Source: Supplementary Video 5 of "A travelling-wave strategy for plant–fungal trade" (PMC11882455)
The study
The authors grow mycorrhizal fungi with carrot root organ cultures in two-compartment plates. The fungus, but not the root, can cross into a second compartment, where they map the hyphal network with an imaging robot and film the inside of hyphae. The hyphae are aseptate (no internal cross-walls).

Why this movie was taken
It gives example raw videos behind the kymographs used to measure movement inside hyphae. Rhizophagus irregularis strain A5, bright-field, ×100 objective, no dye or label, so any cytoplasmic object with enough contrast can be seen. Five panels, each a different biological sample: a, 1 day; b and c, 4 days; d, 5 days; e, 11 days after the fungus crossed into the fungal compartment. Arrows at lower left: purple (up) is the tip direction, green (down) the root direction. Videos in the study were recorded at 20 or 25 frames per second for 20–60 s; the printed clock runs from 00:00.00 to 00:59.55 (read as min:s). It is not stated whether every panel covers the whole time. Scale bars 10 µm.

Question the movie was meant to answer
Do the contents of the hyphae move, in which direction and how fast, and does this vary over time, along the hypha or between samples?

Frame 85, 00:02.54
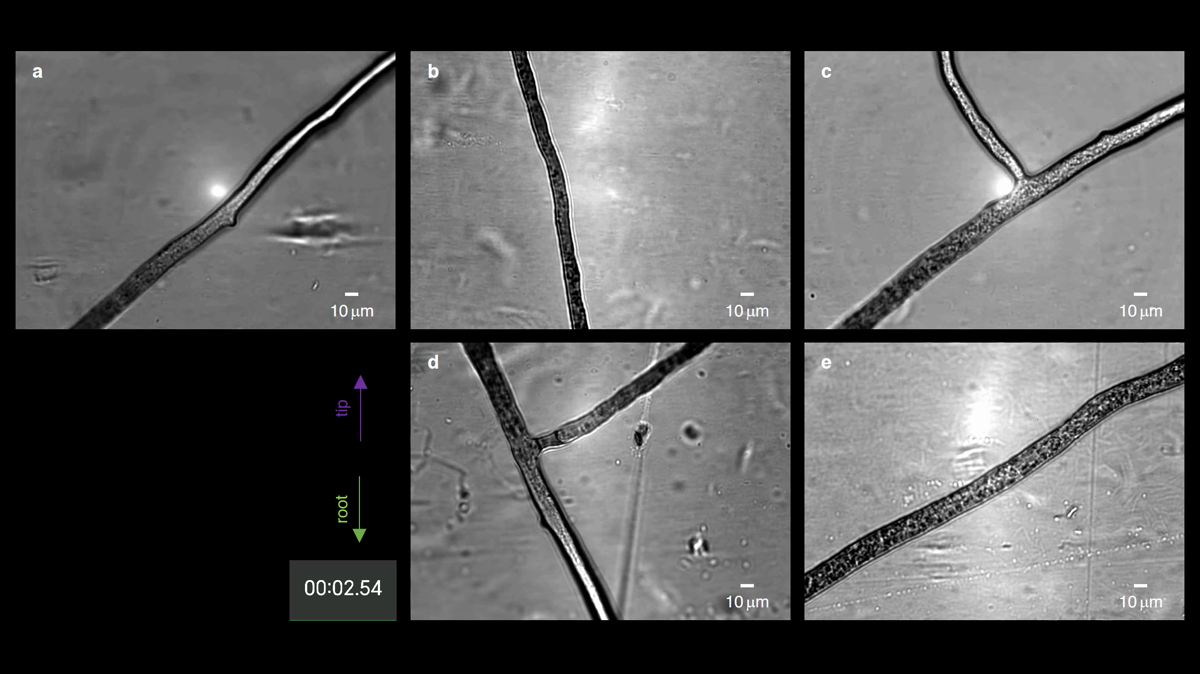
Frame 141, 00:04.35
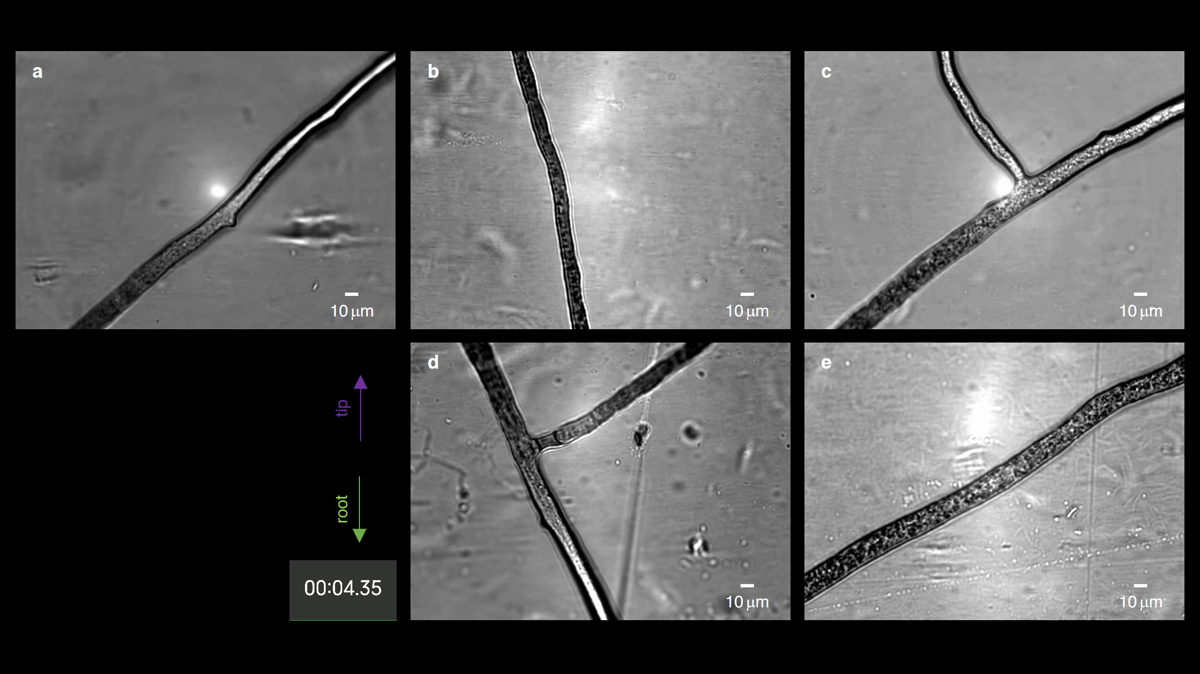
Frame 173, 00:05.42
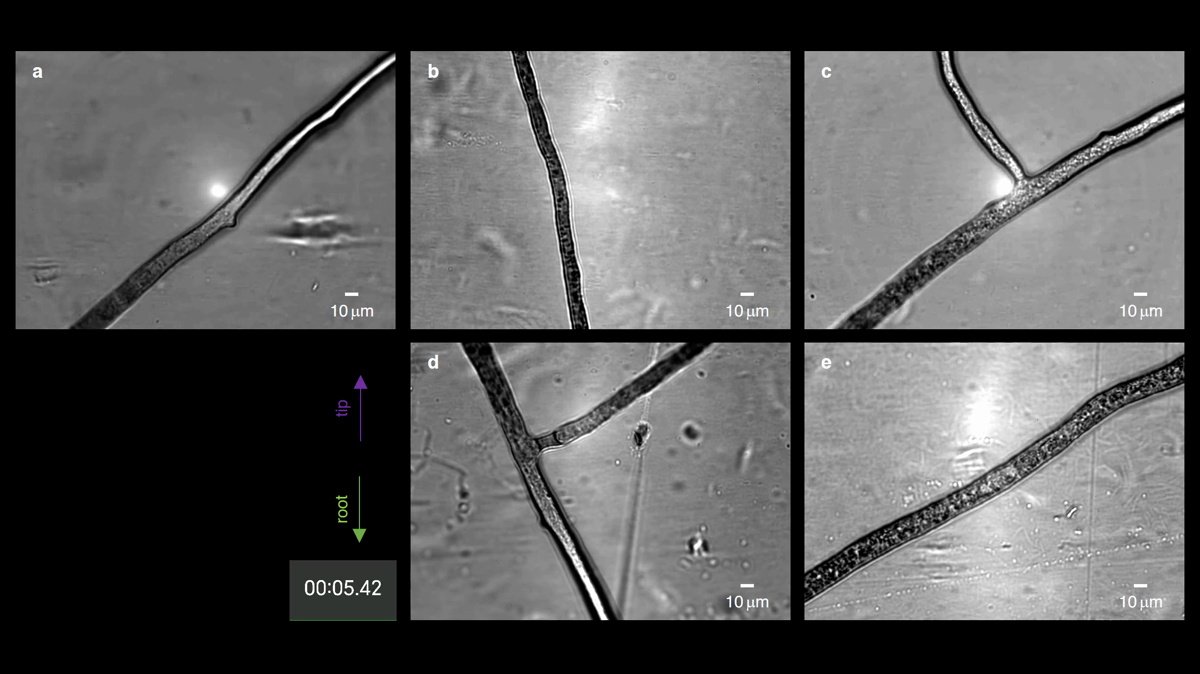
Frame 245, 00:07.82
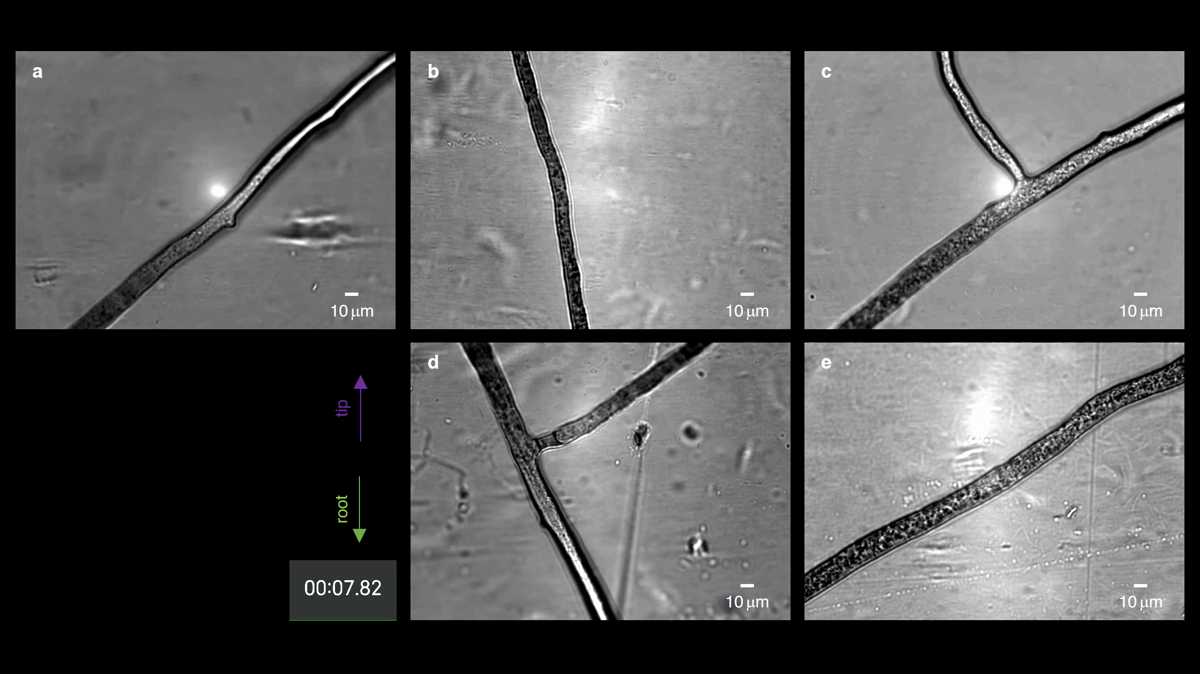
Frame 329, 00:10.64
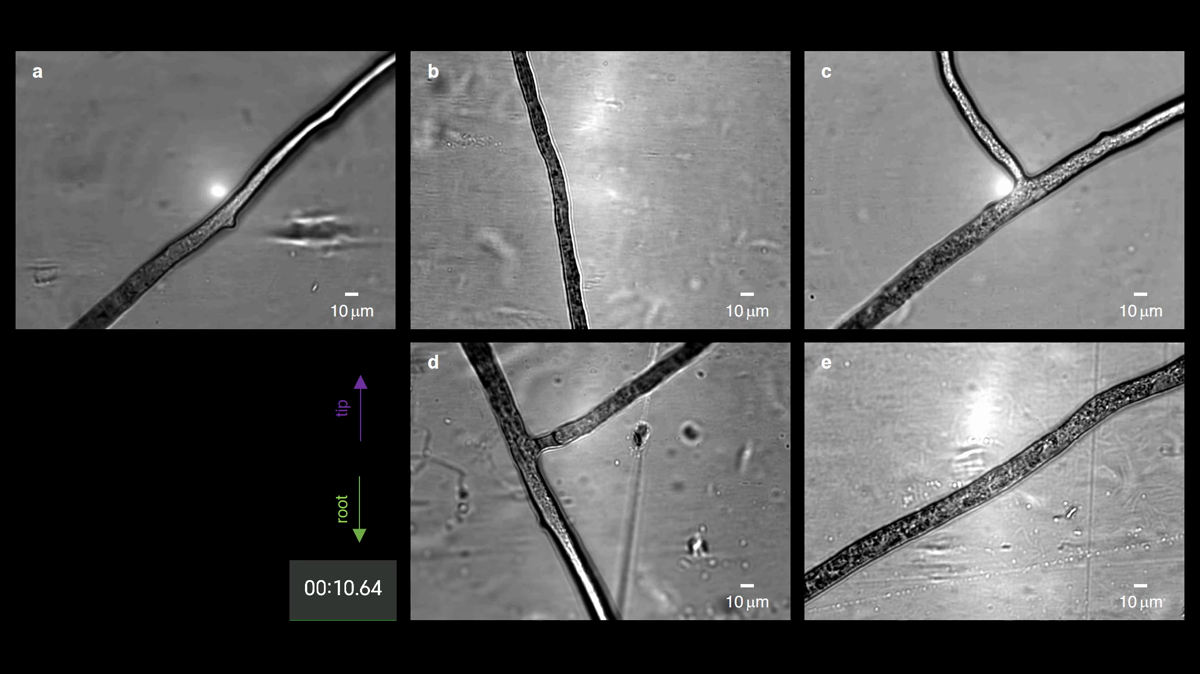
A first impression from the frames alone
A tipward population keeps about the same speed while the surrounding cytoplasm runs rootward, speeds up and reverses. Seen: some particles in a go tipward at about 6 µm/s while most contents go rootward at 2-3, then about 9, then 12-20 µm/s. They are still going tipward when the bulk turns at about 13.2 s. Inference: passive cargo should change wall-frame speed as the fluid does. A speed nearly independent of the stream suggests cargo held on tracks fixed to the wall or cortex, with motors that are not stripped off by counterflow of more than 10 µm/s. Alternatively the lane is a separate fluid layer or compartment shielded from the main stream, such as flow around or inside a long vacuole. Either would make one hypha a two-lane line, with a reversing bulk lane and a steady tipward lane.

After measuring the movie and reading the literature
Steady wall lane beside a reversing cytoplasmic stream
Inside one fungal thread, particles along one wall kept moving one way at nearly constant speed while the main stream beside them ran the other way at up to about four times that speed, and reversed twice; a second thread showed nearly the same, a third did not show it clearly.

Missing first: no label, inhibitor, depth-resolved or raw-rate data exist here, individual particles were not tracked, and the lane strip was chosen after seeing the kymographs. The mechanism is untested.

The observation itself holds. Kymographs in strips across panel a show tipward tracks along the upper-left wall for the 20 s in which the panel moves. Velocity spectra show a band near 6 µm/s while mid-tube flow rises from 2 to about 25 µm/s rootward, turns tipward near 13.2 s and back near 15.6 s. In 108 of 108 counterflow frames the lane is detected, at 5.84 +/- 0.43 µm/s, slope on bulk speed -0.006 (CI -0.037 to 0.020). Mid-tube passes in 1 of 108 frames and the opposite wall in 7 of 102. The two stated refutations, one-to-one coupling and aliasing, fail for counterflow.

Of three reversing hyphae, two show it. In e the lane is found in 95% of 186 frames with a small coupling (0.06, CI 0.004-0.10). In c only 47% of 79 frames pass, and because the search window starts at +2 a coupled lane would drop out, so c is no clear repeat. The synthetic coupled strip shows this limit: only 24% of frames passed, slope 0.38. During tipward bulk the lane reads faster and coupled, but cannot be separated from the bulk. By eye, Video 3 supports, Video 6 is ambiguous, and Video 9 shows none but was poorly aligned.

Motor cargo on anchored tracks is my best guess (60%); a separately driven cortical layer is the main rival (28%). Rootward granules in the lane's strip average only 4 µm/s, so motors resisting more than 10 µm/s is not shown. The lane's inner edge is slower, and one object stopped and joined the bulk. In e a steady rootward band appears during tipward bulk.

Two source cautions. The printed bars imply a 292 µm panel, but the supplement gives 141 µm and the Video 9 bar fits the latter, so absolute speeds may be half. Turning times in ED Fig. 10a, c and e match Video 5 only with one of them reversed, so tipward versus rootward is unsettled.

The paper reports antiparallel streams and asks how they arise without this comparison; ED Fig. 7 was read by legend only. Nearest opened paper: oomycete nuclei moving against flow. What remains new is the measured independence from the stream in one hypha, nearly so in a second.

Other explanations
1. Shielded or separately driven cortical fluid layer or compartment: about 28%. For: slow near-wall granules, graded lane edge (5.8, 5.0, 4.4), one-sidedness, the steady bulk-like bands in b and d. Against: opposite directions in one strip; no vacuole boundary seen. Depth projection prevents a decision.

2. Passive shear or return flow of one fluid: about 3%. Against: a return flow should grow with the bulk; slope about 0 in a.

3. Aliasing, drift, frozen frames: about 2%. Against: mid-tube and opposite-wall strips (1 of 108, 7 of 102), shuffled null, drift under 1 px.

4. A second hypha above or below: about 3%. No second outline seen; a similar band occurs in e.

5. Unknown: about 4%.

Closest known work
PMC11882455 (source, opened): same hypha; antiparallel streams and reversals, no test of one stream's speed against the other's.

PMC6775453 (nearest other paper, passages opened): Phytophthora palmivora nuclei drift with the flow or stop or move against it (8.5% against flow), movement linked to microtubules, and switch between the states. Same: active movement against flow in a coenocytic hypha, and hand-off to passive drift. Differs: oomycete, labelled nuclei, no steady side lane, no speed-against-flow measurement in the passages read.

What is left as new: the measured near-zero dependence of lane speed on a changing and reversing stream in one mycorrhizal hypha (nearly so in a second).

Not opened: PMC2794216 (Ramos-Garcia 2009; not available); PMC9802684 and PMC2694278, search entries only. Other searches gave no match; the older mycorrhizal streaming literature is largely outside this collection, so absence is weak evidence.

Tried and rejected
Aliasing, drift, frozen frames. Smooth-path lane tracing favours constant values and was replaced by light-smoothed peaks with a shuffled null. Slopes during tipward bulk (0.11 in a, 0.25 e, 0.49 c) are not interpretable because lane and bulk overlap. First straight cuts of Videos 3, 6, 9 left the hypha and were redone; Video 9 stayed poor. Rejected: lane at both walls of a (opposite wall 7 of 102), lane at c's lower wall (7 of 80), c as a clear repeat (47%), and motors shown to resist more than 10 µm/s of local counterflow.

